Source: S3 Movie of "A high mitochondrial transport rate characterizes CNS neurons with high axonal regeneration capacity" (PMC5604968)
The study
The authors grow embryonic day 18 mouse cortical neurons in microfluidic chambers that separate axons from cell bodies and dendrites, sever the axons, and film cargo transport in the regrowing axons. They compare neurons lacking PTEN and SOCS3, a deletion known from earlier in vivo work to boost axon regeneration, with littermate controls, for three cargos: mitochondria, synaptic vesicle precursors and late endosomes.

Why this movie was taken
It covers the late endosome cargo. Neurons were transfected with Rab7-GFP, which marks late endosomes, plus DsRed2 as an axonal marker; only the green channel was recorded. Title cards name two conditions: PTENf/f; SOCS3f/f (control, no Cre) and PTENf/f; SOCS3f/f; SynCre (both genes deleted in neurons), each 20 h post injury. They appear to be shown one after the other, but the exact layout is not confirmed. Spinning disc confocal, 60 frames, one every 2 s (about 2 min), played at 10 frames/s. Scale not stated.

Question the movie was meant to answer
How do Rab7-GFP-labelled organelles move along regrowing axons, and does their movement differ between the two genotypes?

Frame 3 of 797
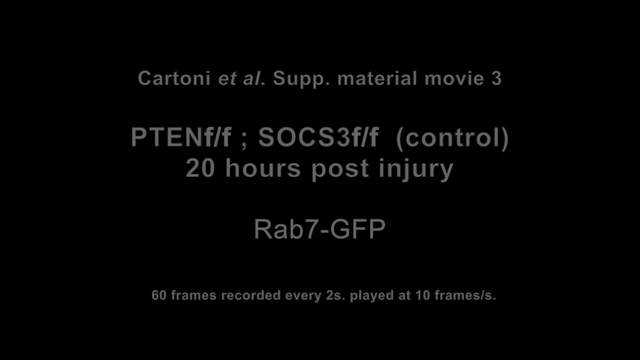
Cortical neurons depend on traffic along their axons, and late endosomes are part of the homeward flow. These organelles carry the small GTPase Rab7, which in its active form recruits effectors: RILP brings in dynein-dynactin, which pulls toward the cell body, while FYCO1 and protrudin can link late endosomes to kinesin-1 for outward runs. Axonal microtubules point their plus ends toward the tip, so the motor engaged sets direction, and opposing motors on one organelle can produce pauses and reversals. In other neurons, late endosomes mature as they travel, delivering worn membrane and signalling receptors toward degradative lysosomes near the soma.

After the cut, the axon stump must reseal, rebuild a growth cone and extend again. PTEN restrains PI3K-mTOR signalling and SOCS3 restrains JAK-STAT3 signalling, so losing both raises growth capacity. The experiment asks whether that state also changes late endosome movement, or whether any transport effect is limited to other cargos.

No axon is visible yet: the title card introduces control neurons 20 hours after injury. Without Cre, their floxed genes should remain intact, so both brakes on growth should be in place. These axons will supply the baseline for Rab7-GFP organelle movement.

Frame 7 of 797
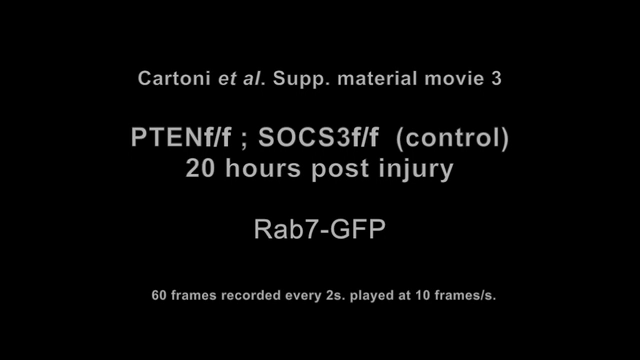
The control neurons are still not in view: only the title card is present, so nothing can yet be said about how their late endosomes move.

The card's sampling rate does set what can be read once axons appear. In other neurons, late endosomes driven by dynein or kinesin run at roughly 0.5 to 2 µm per second, so an organelle in a steady run should jump about 1 to 4 µm between images taken 2 s apart. Pauses or reversals shorter than that will be missed. Two minutes is long enough to separate moving from stalled organelles, but too short to show much axon regrowth. Rab7-GFP should also give a faint haze along the axon, because inactive Rab7 is held in the cytosol by GDI, so the discrete puncta are the part to follow as probable late endosomes, perhaps with some lysosomes.

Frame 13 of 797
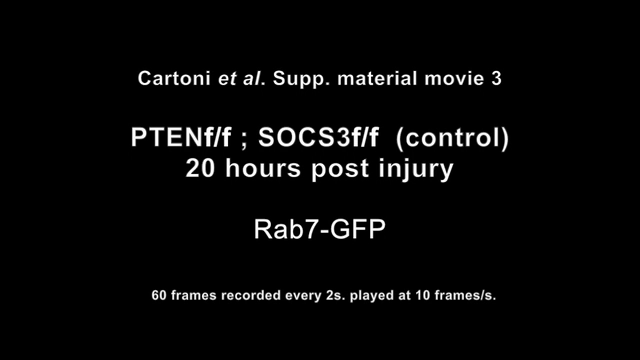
The control axons have still not appeared, and only their title card is shown, so this interval adds no evidence about late endosome movement.

The 20-hour time point does shape how the coming baseline should be read. In other cut axons, calcium influx, membrane resealing and local breakdown of microtubules take place over minutes to a few hours. By 20 hours the surviving axons have probably rebuilt continuous microtubule tracks, so the Rab7-GFP organelles should report traffic in a regrowing axon rather than the acute injury response. Embryonic cortical neurons also keep much of their developmental growth capacity, even with PTEN and SOCS3 intact. These controls are therefore better thought of as axons that can regrow at an ordinary rate than as axons that fail, and any genotype effect on transport would be a shift from an already active state.

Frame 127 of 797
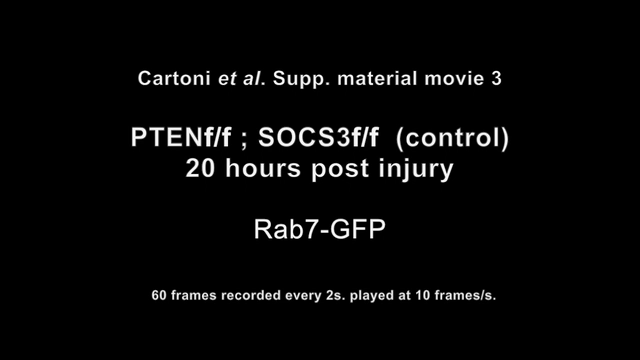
The control axons are still out of view behind the same title card, so their late endosomes have given no evidence yet about speed, direction or the fraction that move.

One caution belongs to the reporter itself. The neurons make Rab7-GFP from a transfected plasmid on top of their own Rab7, and in other cells raising active Rab7 can enlarge late endosomes, cluster them or bias them toward dynein. The control axons will therefore probably show traffic already somewhat shaped by extra Rab7. That matters less for comparing genotypes, provided both express similar amounts, than for taking any single speed as the natural one.

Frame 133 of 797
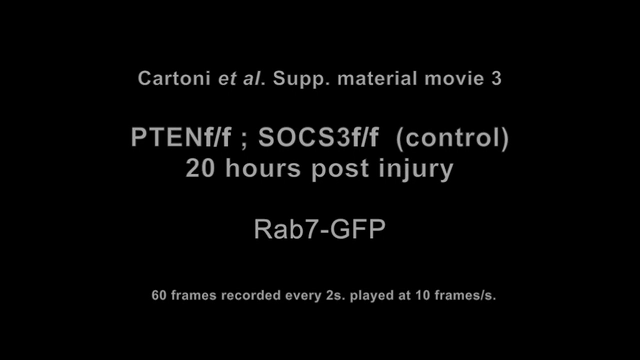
The control axons are still not in view. Their title card is only now fading out, so this interval says nothing about late endosome behaviour in the regrowing axons.

When the axons appear, the first thing to establish is which end leads to the cell body. Rab7-GFP cannot supply this by itself, because a late endosome looks the same whether dynein or kinesin is pulling it. In other neurons, late endosomes in the axon move mostly toward the soma, but many pause or shuttle back and forth. A shared drift among the puncta would therefore only suggest the homeward direction, and inferring polarity from it would be circular if the question is whether direction differs between genotypes. Speed, pausing and the fraction of organelles that move can be judged without knowing where the soma lies, so these are the safer baseline measures.

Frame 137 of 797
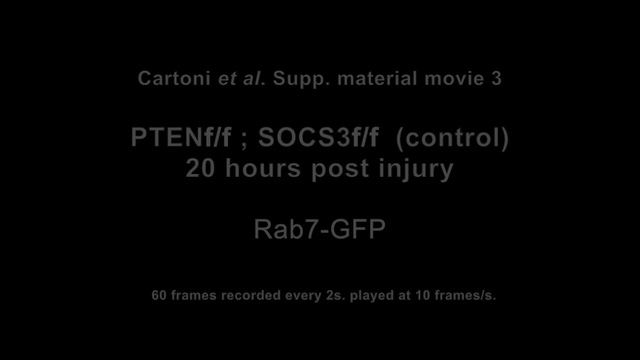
The control axons are still hidden while their title card fades further, so their late endosomes have yet to supply any evidence about transport.

Once they appear, the still organelles will deserve as much attention as the moving ones. A late endosome can stop because its motors detach, because dynein and kinesin pull against each other, or because it is tethered. In other cells, Rab7 organelles make contacts with the endoplasmic reticulum and mitochondria, and some pause where these touch. A Rab7-GFP punctum that stays put for the whole two minutes would therefore not prove that the microtubule track is damaged. Damage or crowding would be a better guess if several puncta halted at the same place in one axon, whereas others passing a stationary punctum would show that the tracks there still carry traffic.

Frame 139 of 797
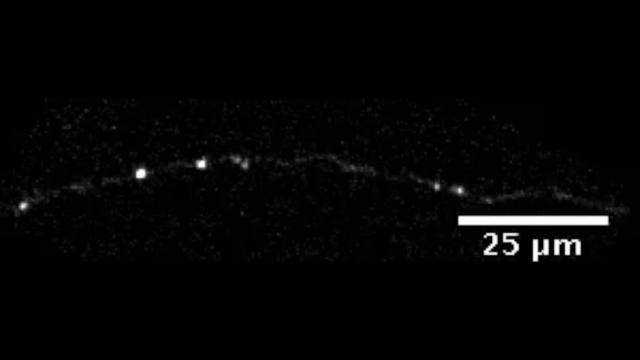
A control axon now comes into view, carrying its late endosomes as a sparse set of separate cargos: about seven Rab7-GFP puncta lie along roughly 100 µm of axon. They are unevenly spaced, with close neighbours about 4 µm apart near one end and an almost empty stretch of about 30 µm in the middle. Two are much brighter than the rest. These probably carry more Rab7 on a larger, more mature organelle, or are several endosomes clustered below the resolution limit.

Between them, a faint signal traces the axon, as expected for cytosolic Rab7-GFP, though small unresolved vesicles could contribute. The axon looks continuous across this segment, with no obvious swelling packed with organelles.

This first image cannot show which endosomes are moving. A running endosome could cover the 4 µm between close neighbours in one 2 s interval, so identities there may become ambiguous, whereas the isolated bright puncta should be easy to follow. Neither the soma nor the tip is identifiable.

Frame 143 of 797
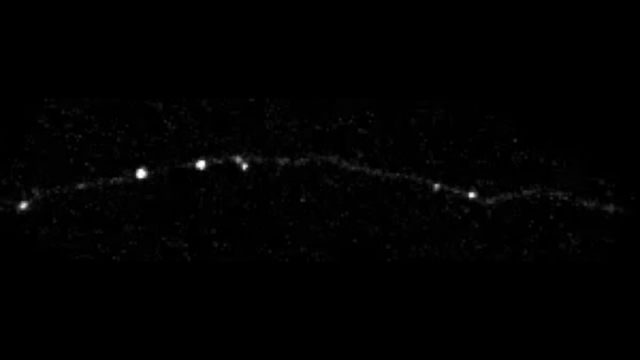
One late endosome in the control axon is now running while its neighbours stay put. The brighter member of the close pair beyond the sparse middle stretch has moved about 2 µm away from its dimmer partner, widening their gap from about 4 to 6 µm. The partner and the other clear Rab7-GFP puncta, including the two brightest, have moved by no more than the jitter. That rules out drift of the whole axon and points to motor-driven transport of a single organelle.

A single 2 s interval separates these images, so the speed is about 1 µm/s, within the range for dynein or kinesin-1, and the motor cannot be named without knowing where the soma lies. The microtubules evidently carry traffic here, so the still partner is probably paused, tethered or held by opposing motors. This interval is too short to call any endosome permanently stationary.

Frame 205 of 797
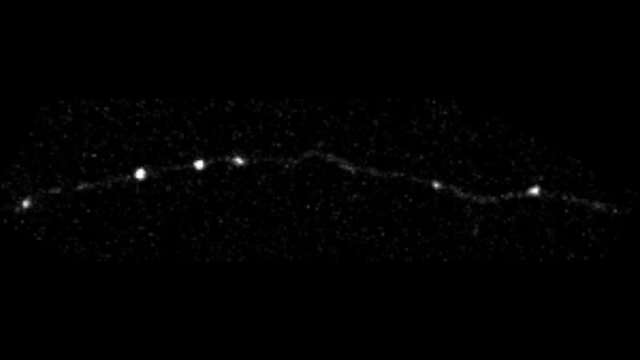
The late endosome that was running in the control axon has now stopped, showing the run-and-pause behaviour expected when a motor drives a cargo only part of the time. It ran on at up to about 1.5 µm/s and stopped within roughly 10 s, with its gap from the stationary dim partner nearly tripled to about 17 µm. It then held position, give or take a small wobble, for the remaining half minute. Its motors probably disengaged or became balanced by opposing ones, though a tether is possible. At the very end a smaller Rab7-GFP spot appeared about 2 µm behind it, and the two then became one brighter, elongated spot, so the new shape probably reports contact with a second endosome rather than a renewed run.

The other large Rab7-GFP organelles stayed put, so this axon's traffic is mostly paused. Near the brightest two, a close pair became one resolvable punctum within a few seconds. The total Rab7-GFP signal there did not fall, which favours two endosomes coming together over one leaving, although fusion cannot be told from overlap. Late in the interval that punctum moved back by about 1.3 µm, to where one member had been.

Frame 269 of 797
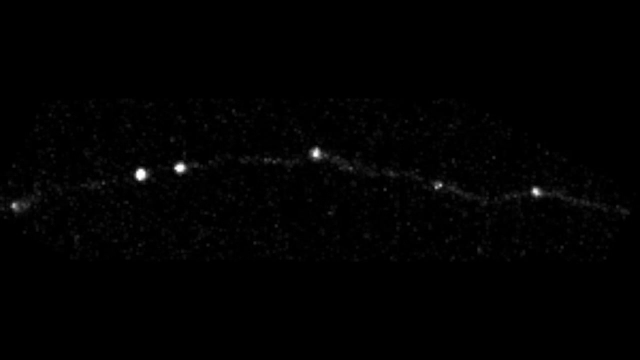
Opposing motors are now at work in the same control axon, carrying late endosomes in opposite directions while others stay paused. The Rab7-GFP organelle bordering the sparse middle stretch first crept, then advanced in steps and finally ran at close to 1 µm/s, covering about 13 µm, or some 40% of that stretch, before halting in the last few seconds. Over half of the distance came in the last third of the interval. Its neighbour, one of the two brightest, held still until the last 6 s or so, then ran nearly 4 µm the opposite way, toward the brightest organelle, which did not move. If microtubules are uniformly plus-end-out, as known for axons, one was probably driven by dynein and the other by kinesin; which is which stays open without the soma.

That late departure shows at least one long-paused endosome could still be moved, arguing against a permanent anchor. The endosome at the far end of the axon, beyond the brightest, also ended a pause with a short step of about 1.5 µm in that same direction. The travelling organelle looked two-lobed at times, as expected if the two endosomes that came together earlier now share one run. The earlier runner became compact again without leaving, so its elongation did not signal a new run.

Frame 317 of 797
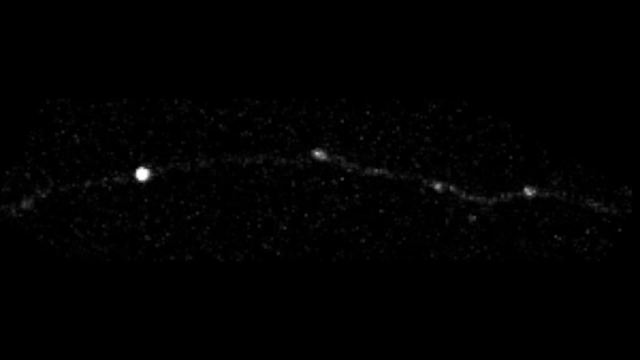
The late endosome that had just left its pause completed its run, at about 1 µm/s, and met the brightest one. The pair then reported contact rather than an immediate, settled merger: they appeared as one Rab7-GFP spot, stretched into two joined lobes about 1.5 µm apart, then became compact again. The stretch along the axon suggests that a motor pulled one partner back while a tether or the other's anchorage resisted. Since then they have stayed together, with only a slight brief elongation, as a spot larger than either partner was alone.

In other cells, Rab7 recruits the HOPS tethering complex, which docks late endosomes with one another or with lysosomes before SNARE-driven fusion. That is a plausible basis for this pairing, but overlap below the resolution limit would look the same, and extra Rab7 may favour clustering.

Shortly after the two met, the endosome at the axon's far end broke its pause and ran out of the imaged segment in the same direction, leaving only a dim, diffuse signal behind. A second long-paused cargo was therefore also still movable. The endosome that had travelled into the sparse stretch and the earlier runner both stayed put, so the control axon again combines short, directed runs with long pauses.

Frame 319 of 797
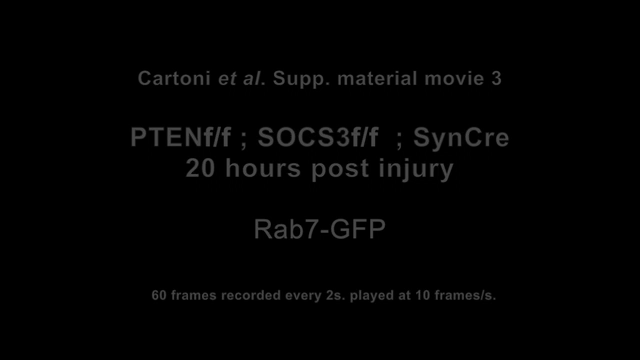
The control axon's recording is over, and the axon lacking both growth brakes is not yet in view: only its title card has appeared, which confirms that the genotypes are shown one after the other. The control leaves a baseline of mostly paused late endosomes, with a few short runs in both directions.

In the next neurons, Cre, presumably driven by the synapsin promoter, should have deleted PTEN and SOCS3. In other cells, PTEN loss raises PIP3 and Akt activity, which stimulates mTORC1 and inhibits GSK3, a kinase that can regulate dynein and kinesin-1. SOCS3 loss prolongs STAT3 signalling, which changes transcription and may stabilise microtubules. Changes to shared motors or tracks could alter Rab7-GFP traffic, whereas changes in cargo-specific adaptors might spare it. One axon per genotype can illustrate a difference but not establish one, since late endosome traffic probably varies widely between axons.

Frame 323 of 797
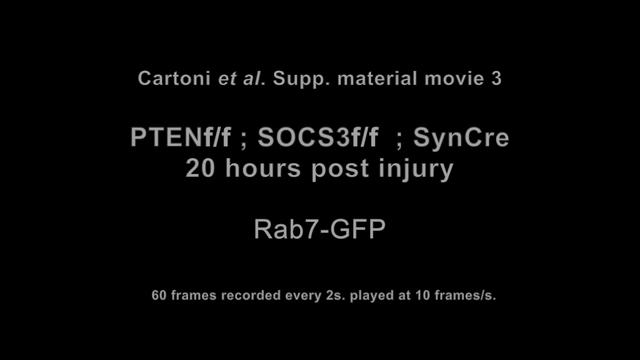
The doubly deleted neurons are still not in view; only their title card has brightened, so there is no evidence yet on how their late endosomes move. The card does give the same time after injury and the same sampling as the control, so runs and pauses can be compared directly.

The two deletions probably act differently in these cells. Cre removes the genes, not protein already made, so the effect depends on how early Cre came on and how fast PTEN turns over in the axon. PTEN is normally present all the time, so its loss should raise PI3K signalling wherever growth factors drive it. SOCS3, in contrast, is mainly induced by cytokine signalling as a feedback brake, so its loss matters only if JAK-STAT3 is being activated. In culture, with few glia or immune cells to supply cytokines, that arm may be weaker than in vivo.

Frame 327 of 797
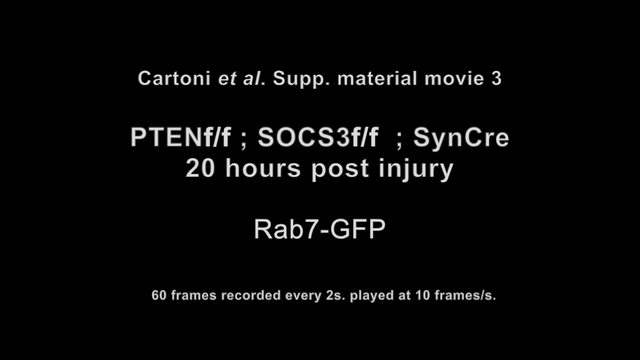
The doubly deleted neurons are still hidden behind their title card, so this interval adds nothing about how their late endosomes move.

One link between the deletion and the marker matters for reading what follows. In other cells, PTEN acts as a protein phosphatase on Rab7 itself: dephosphorylated Rab7 can bind GDI and be delivered to late endosome membranes, and without PTEN, endosome maturation is impaired. If that holds in these axons, losing PTEN could change how much Rab7-GFP sits on organelles rather than in the cytosol, and which effectors and motors it recruits, independently of any growth programme. A change in puncta number or brightness against the axonal haze would therefore not necessarily mean a change in transport, though expression level and focus could produce the same difference. Runs, pauses and reversals of individual organelles remain the better comparison with the control.

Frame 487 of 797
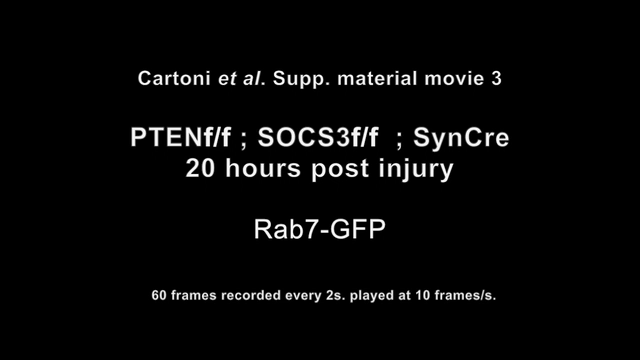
The doubly deleted neurons are still out of view behind their unchanged title card, so their late endosomes have yet to provide anything to compare with the control.

A growth-promoting state could plausibly alter late endosome traffic by favouring outward runs. In other neuron-like cells, the endoplasmic reticulum protein protrudin hands kinesin-1 to Rab7 endosomes through FYCO1. The endosomes then move outward and fuse near the tip, adding membrane that helps the process extend. If losing PTEN and SOCS3 engaged this route, the axon might show more or longer runs toward its tip. The route also depends on PI3P, however, which is made mainly by Vps34, whereas PTEN acts chiefly on PIP3, so there is no strong reason to expect a direct effect. Traffic much like the control's, with short runs and long pauses, would therefore be an equally reasonable outcome.

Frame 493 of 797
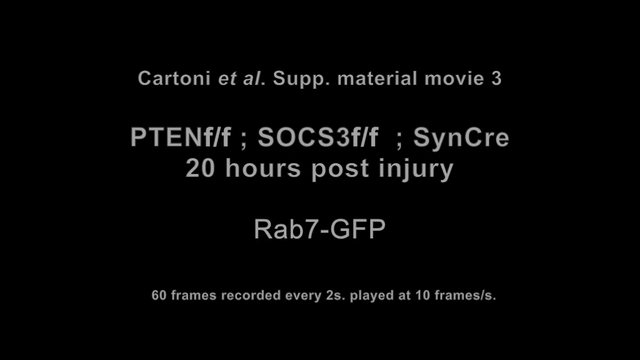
The doubly deleted neurons are still not in view while their title card fades, so their late endosomes have given no evidence yet about movement.

Late endosomes may do more than ride on the growth pathway's effects, because mTORC1 is activated on the surface of late endosomes and lysosomes. In non-neuronal cells, nutrients and growth factors shift these organelles outward, partly through BORC, Arl8 and kinesin-1, whereas starvation gathers them near the nucleus through dynein. If PTEN loss mimics the growth-factor state in these axons, it could tilt the balance toward outward runs, but whether that rule holds along a long axon is a guess. A change confined to one direction would fit such a shift in motor balance, whereas more frequent runs both ways would fit better with altered tracks or release from tethers. Relative direction can be read without the soma, but assigning it as outward cannot.

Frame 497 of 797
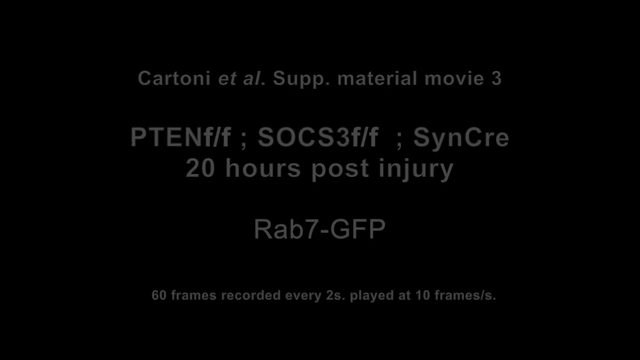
The doubly deleted neurons are still not in view while their title card fades almost to black, so their late endosomes have given no evidence yet about movement.

The study's other two cargos show why this one is a useful test. In other neurons, mitochondria are linked to kinesin-1 and dynein by Miro and TRAK, and synaptic vesicle precursors are carried outward mainly by the kinesin-3 motor KIF1A, whereas late endosomes depend on Rab7 effectors and Arl8. All three share the same microtubules, and dynein serves as a common inward motor. If deletion of PTEN and SOCS3 improved the tracks generally, late endosomes should probably run more too. If it acted through mitochondrial adaptors, they could keep the control's pattern of long pauses and short runs. This movie alone can address only the late endosome part of that comparison.

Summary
Late endosomes in axons are moved along microtubules by dynein and kinesin, which Rab7 recruits through effectors, and they can be held still by balanced motors or tethers. In the one control axon (frames 139–317, about two minutes of real time), about seven Rab7-GFP organelles were paused most of the time, yet four of them ran at some point.

At frame 143, 2 s in, one endosome was moving at about 1 µm/s away from its still partner. It stopped within about 10 s, and near frame 205 (44 s) a smaller spot joined it. By frame 269 (86 s) another had travelled about 13 µm into the sparse middle stretch, while one of the two brightest left a long pause in the opposite direction. By frame 317 (about 2 min) that one had met the brightest, stretched into two joined lobes with it and stayed with it, and the endosome at the axon's end had run out of view.

After the second title card (frames 319–497), one doubly deleted axon appears in frames 499–677, also about two minutes; the rest is blank. Most of its larger organelles stayed put. One bright endosome left a pause at about 40 s, ran until about 64 s, roughly 13 µm if the control's scale applies, then drifted slowly back. Two others ran short distances the same way and joined neighbours, and several much dimmer spots made runs, mostly in that direction, some at about 1 µm/s.

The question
Partly. Late endosomes in both axons make short, intermittent runs separated by long pauses, at similar speeds of about 1 µm/s, reaching about 1.5 µm/s in the control. Still neighbours rule out drift of the whole axon. Among organelles clear at the start, four of about seven ran in the control and three of about thirteen in the doubly deleted axon, so this pair of axons gives no sign that deletion makes the larger late endosomes run more. The control's clear runs were split between both directions, whereas those in the deleted axon mostly shared one.

The movie cannot show whether the genotypes differ. One axon each only illustrates. The dim runs in the deleted axon are no counter-evidence, because spots that faint would be lost in the control's noisier background. Outward and homeward cannot be assigned because neither soma nor tip was identified. The control carries a 25 µm scale bar but the deleted recording has none. Kymographs from many axons and cultures, with known polarity and matched display, are needed.

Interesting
1. Two bright control endosomes met, stretched apart and stayed together (frames 269–317). In the doubly deleted axon a bright endosome likewise moved into a neighbour in a cluster (about frames 553–565). They may have docked through HOPS before fusing. The associations are fairly secure, fusion is not. Two-colour Rab7 and LAMP1 imaging with content-mixing dyes, with and without VPS39 or VPS41 knockdown, would test this at low Rab7 expression.

2. Long-paused endosomes abruptly departed in both axons (control by frame 269 and near frame 281, deleted from about frame 559). Their pauses were therefore reversible, perhaps through release from an ER or mitochondrial contact or a shift in motor balance. I am confident of the departures but not their cause. Co-imaging ER, mitochondria and Rab7, with acute dynein or kinesin-1 inhibition, could separate these.

3. In the control, two close endosomes became one spot in the first few seconds without loss of signal, and that organelle later looked two-lobed as it travelled into the sparse stretch (frames 139–269). It may be two endosomes sharing motors, or one elongated by pulling. Confidence is moderate at this resolution. Faster, super-resolved imaging with differently labelled endosomes could distinguish them.

